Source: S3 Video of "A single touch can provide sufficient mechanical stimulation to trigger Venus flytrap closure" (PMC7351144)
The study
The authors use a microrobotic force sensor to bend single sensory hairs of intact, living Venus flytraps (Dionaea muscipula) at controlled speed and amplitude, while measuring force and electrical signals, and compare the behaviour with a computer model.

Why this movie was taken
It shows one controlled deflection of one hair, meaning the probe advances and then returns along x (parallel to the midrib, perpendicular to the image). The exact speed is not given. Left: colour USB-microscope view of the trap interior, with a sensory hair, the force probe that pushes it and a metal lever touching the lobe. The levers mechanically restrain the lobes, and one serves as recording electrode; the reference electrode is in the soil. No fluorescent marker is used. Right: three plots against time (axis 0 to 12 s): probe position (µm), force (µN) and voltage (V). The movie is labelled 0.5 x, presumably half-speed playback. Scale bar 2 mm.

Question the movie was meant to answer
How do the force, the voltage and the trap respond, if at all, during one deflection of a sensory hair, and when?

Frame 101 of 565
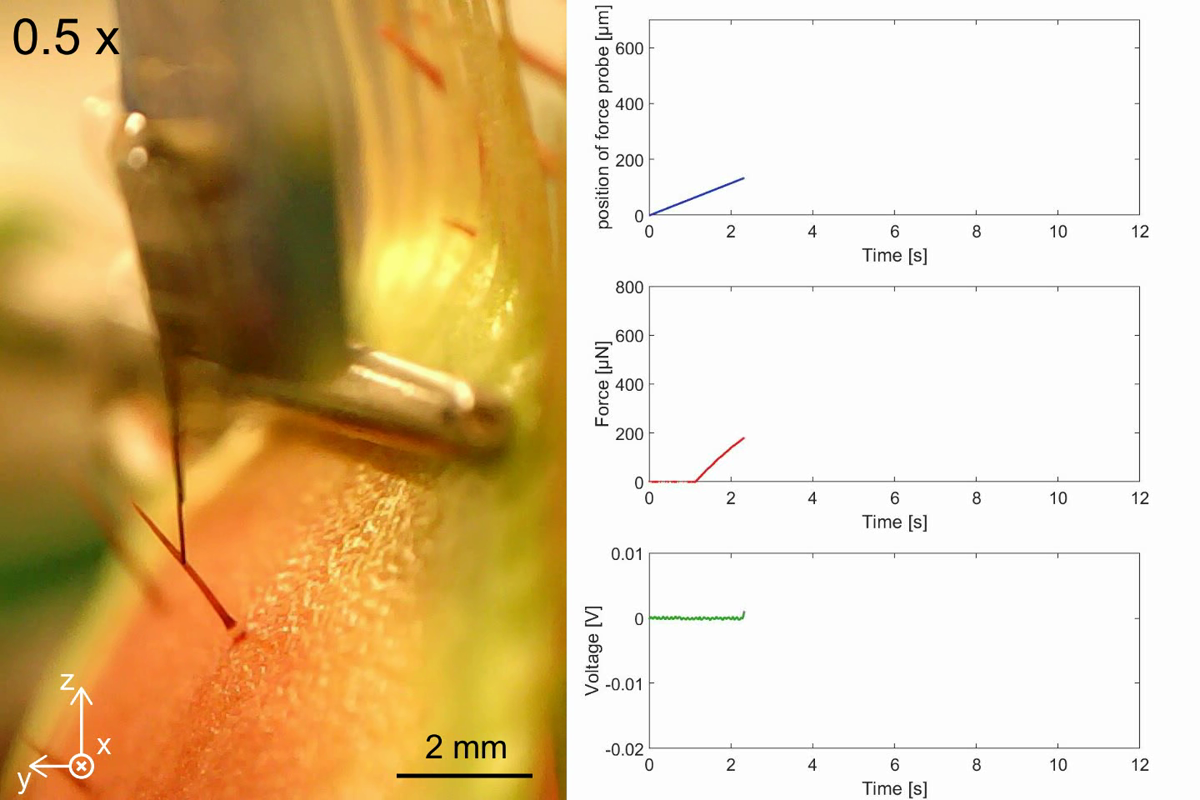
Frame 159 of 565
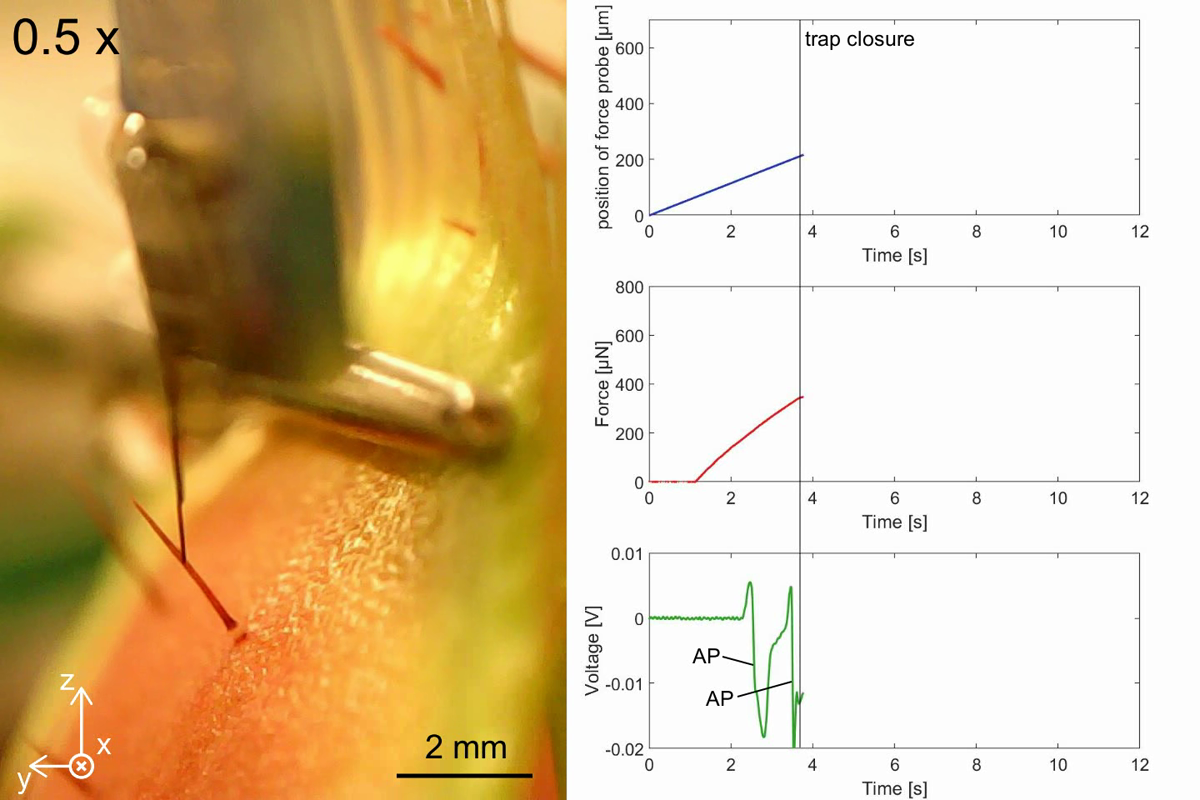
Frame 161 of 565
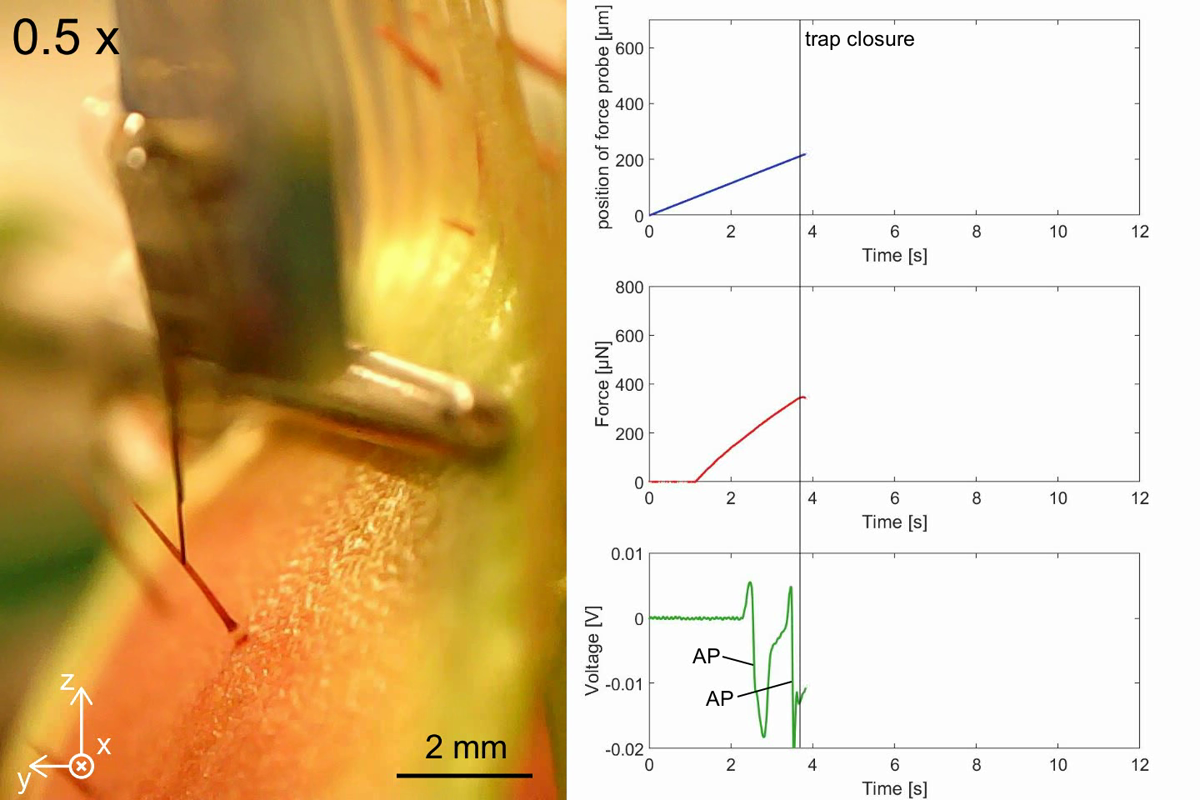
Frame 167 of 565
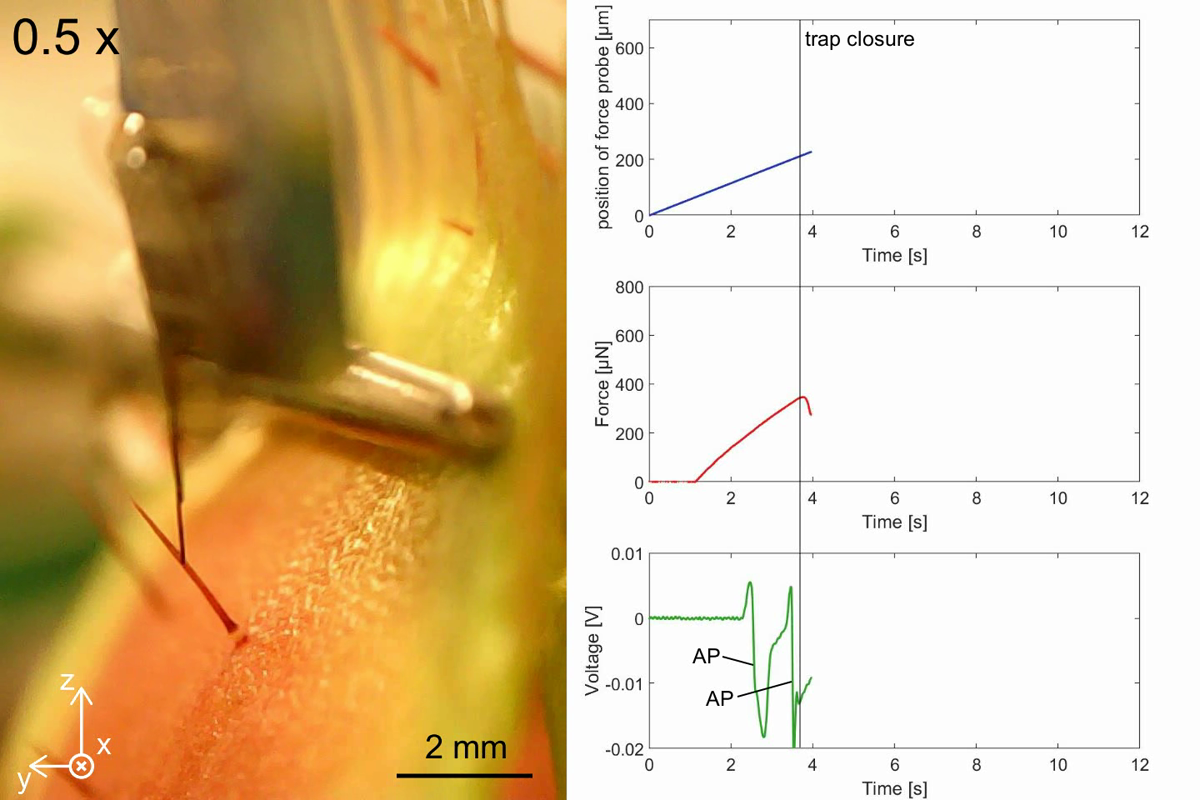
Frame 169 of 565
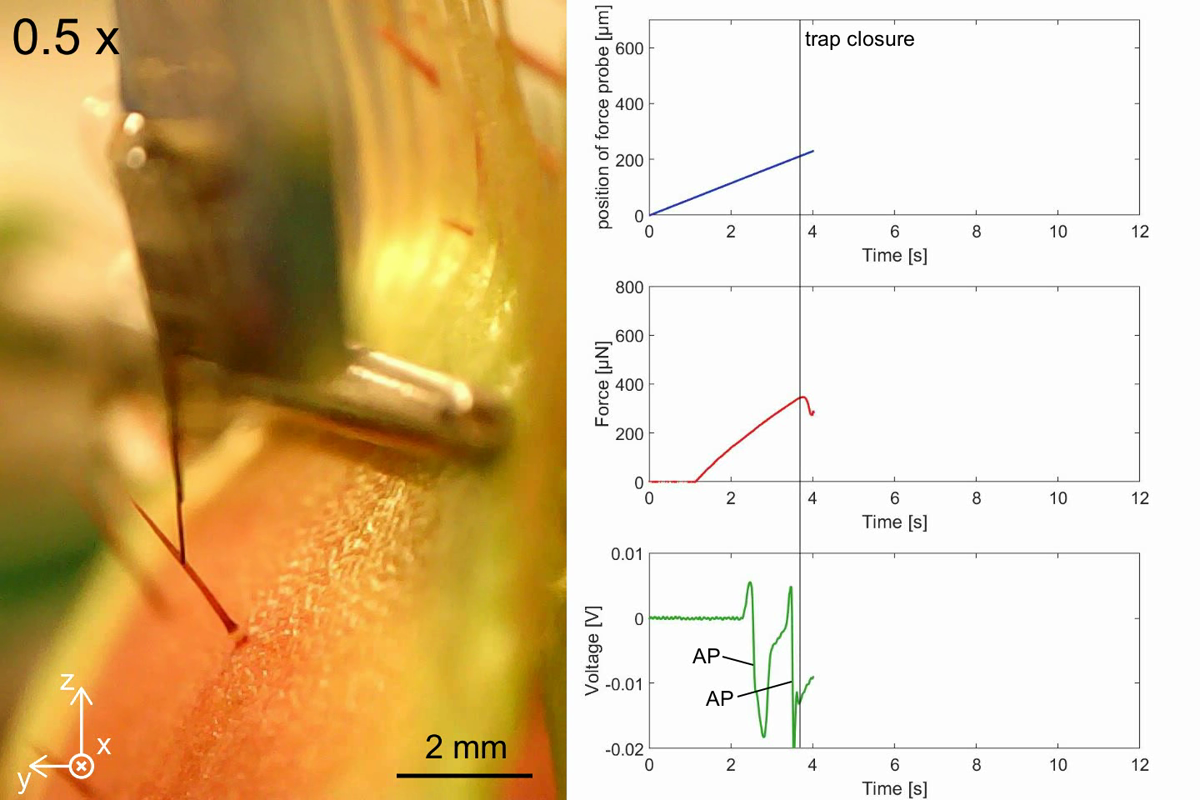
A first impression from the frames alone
One slow continuous bend fires two action potentials and the trap starts closing. Seen: the probe makes contact once, at about 1.1 s, and force rises without interruption. Two labelled action potentials peak about 1 s apart, and the lobe moves just after the second. No second touch occurs. Established: the classic rule asks for two touches within about 30 s. Inference: the trap counts action potentials rather than contacts, and a growing slow bend can re-excite the sensory cells once refractoriness fades. This is probably the main point of the study, so it is important but not undescribed.

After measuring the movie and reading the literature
One slow push closes a Venus flytrap
In this one recorded trap, a single slow, uninterrupted bend of one sensory hair was followed by two electrical pulses about one second apart and then by closure; this is real, and it is the published main result of the source paper.

A Venus flytrap normally needs two touches within about half a minute. In this movie one hair is pushed once, slowly, and the trap starts to close. The decisive control, a slow bend stopped after the first pulse, is not in any movie opened, and the cells' receptor potential was not recorded.

The observation holds for this one trap. The probe moves in a straight ramp at 57 µm/s, meets the hair once at about 1.13-1.15 s, and force then rises with 0 of 93 downward steps. The first pulse peaks at 2.42 s and the second at 3.43 s. Tissue beside the hair is still at 3.53 s, barely displaced at 3.62 s and clearly moving at 3.77 s. The neighbouring hair shows no step before closure.

Some measurements pull the other way. The picture refreshes only every 0.125 s, and its synchrony with the traces was questioned in review. The second pulse falls much faster than the first, 0.07 s or more against 0.32 s, so its fall may include motion artefact. Its rise, from about 3.3 s, precedes any motion I could track.

Of the other movies, one shows a single slow bend. There a never-stimulated trap starts closing while the probe is still advancing, but no voltage was shown. The third shows two fast touches, each followed by a voltage swing. Two pulses from one bend are therefore visible in one movie of one that could show them; the paper plots another case, with the second pulse on the return.

That the trap counts pulses and not contacts is supported by the paper's wider set: closure on advance in 6 slow trials and on return in 11, and none of 11 when a hair was held bent. That the second pulse waits for the refractory period is a model assumption. The 1.03 s period was fitted to reproduce this very sequence, so agreement with 1.01 s proves nothing. A simplified simulation shows that an integrator resetting at each pulse can give a similar time, depending on contact height. An earlier slow bend of the same hair may have primed the trap, though the unstimulated trap makes that an unlikely full cause.

Nothing here is new. It is the title result of PMC7351144, this recording is its Fig 4C, and Fig 6B draws the mechanism. The same group later modelled the dependence on bending speed. Only the choice between time-limited and bend-limited refiring remains, untested.

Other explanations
1. Hidden second touch or slip before AP2. Against: straight ramp, 0 of 93 downward force steps, neighbouring hair and lobe still. About 3%.
2. AP2 is an electrode motion artefact of closure. For: its fall is several times faster than AP1's (0.07 or more against 0.32 s), its trough at 3.50-3.55 s lies next to motion onset, sampling is 0.125 s and synchrony imperfect. Against: its rise begins about 3.3 s, before any tracked motion, and peaks at nearly AP1's height; the paper draws it solid, with only later data dotted. About 8% for the whole pulse; its fall and trough may well be contaminated.
3. Priming by an earlier bend. For: this trap had a preceding non-triggering slow bend (C in Fig 4B), and the authors say it is unclear whether such bends fired APs. Against: 2 min wait; two pulses occur within this bend; an unstimulated trap closes in S2. About 5% as the cause; a lowered threshold is not excluded.
4. Integrator that resets at each AP and needs a further increment of bend. With published constants and desensitisation left out, my simulation gave AP2 at 2.96 s (reset) or 3.07 s (refractory) for h = 1116 µm, and 3.57 or 3.38 s for 1250 µm. Observed onset about 3.3 s. At h = 1250 µm the refractory version is closer; one ramp cannot decide. About 30% as the timing rule.

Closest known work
PMC7351144 (opened): the identical recording and claim; nothing is left as new. PMC8595191 (passages opened): same group; repeats that a single deflection at intermediate velocity can close the trap and models viscoelasticity and fluid flow behind rate dependence; cites Scherzer 2019 for a similar velocity threshold. PMC7963481 (passages opened): FLYC1 channel; states the two-AP, two-touch rule; no single-bend closure in passages read. PMC4123562 (passages opened): cites Brown and Sharp 1910 for one stimulus sufficing at higher temperature; this work was at 19-21 °C. PMC7795956 and PMC8857258: search abstracts only, not opened.

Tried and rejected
Hidden second touch: not found. Lobe motion before AP2: not found, though the same tracker plainly detects closure. A first template on the neighbouring hair shifted before AP2, but it included the pushed hair's shaft; its base alone does not step. A frame-difference spike at 7.3 s is whole-image noise. The AP-like swing at hair release (11.05-11.2 s) cannot be separated from motion; the paper dots it as artefact. My first S2 sensor track hit its search limit; a wider window fixed it. S2 lobe matches before about frame 28 are poor (0.39-0.84) and were not used. Dropped: "2 of 2 movies agree", because neither other movie shows two pulses from one bend; and any claim that slow bending lowers the angle threshold, since 0.12 rad is for fast double bends.

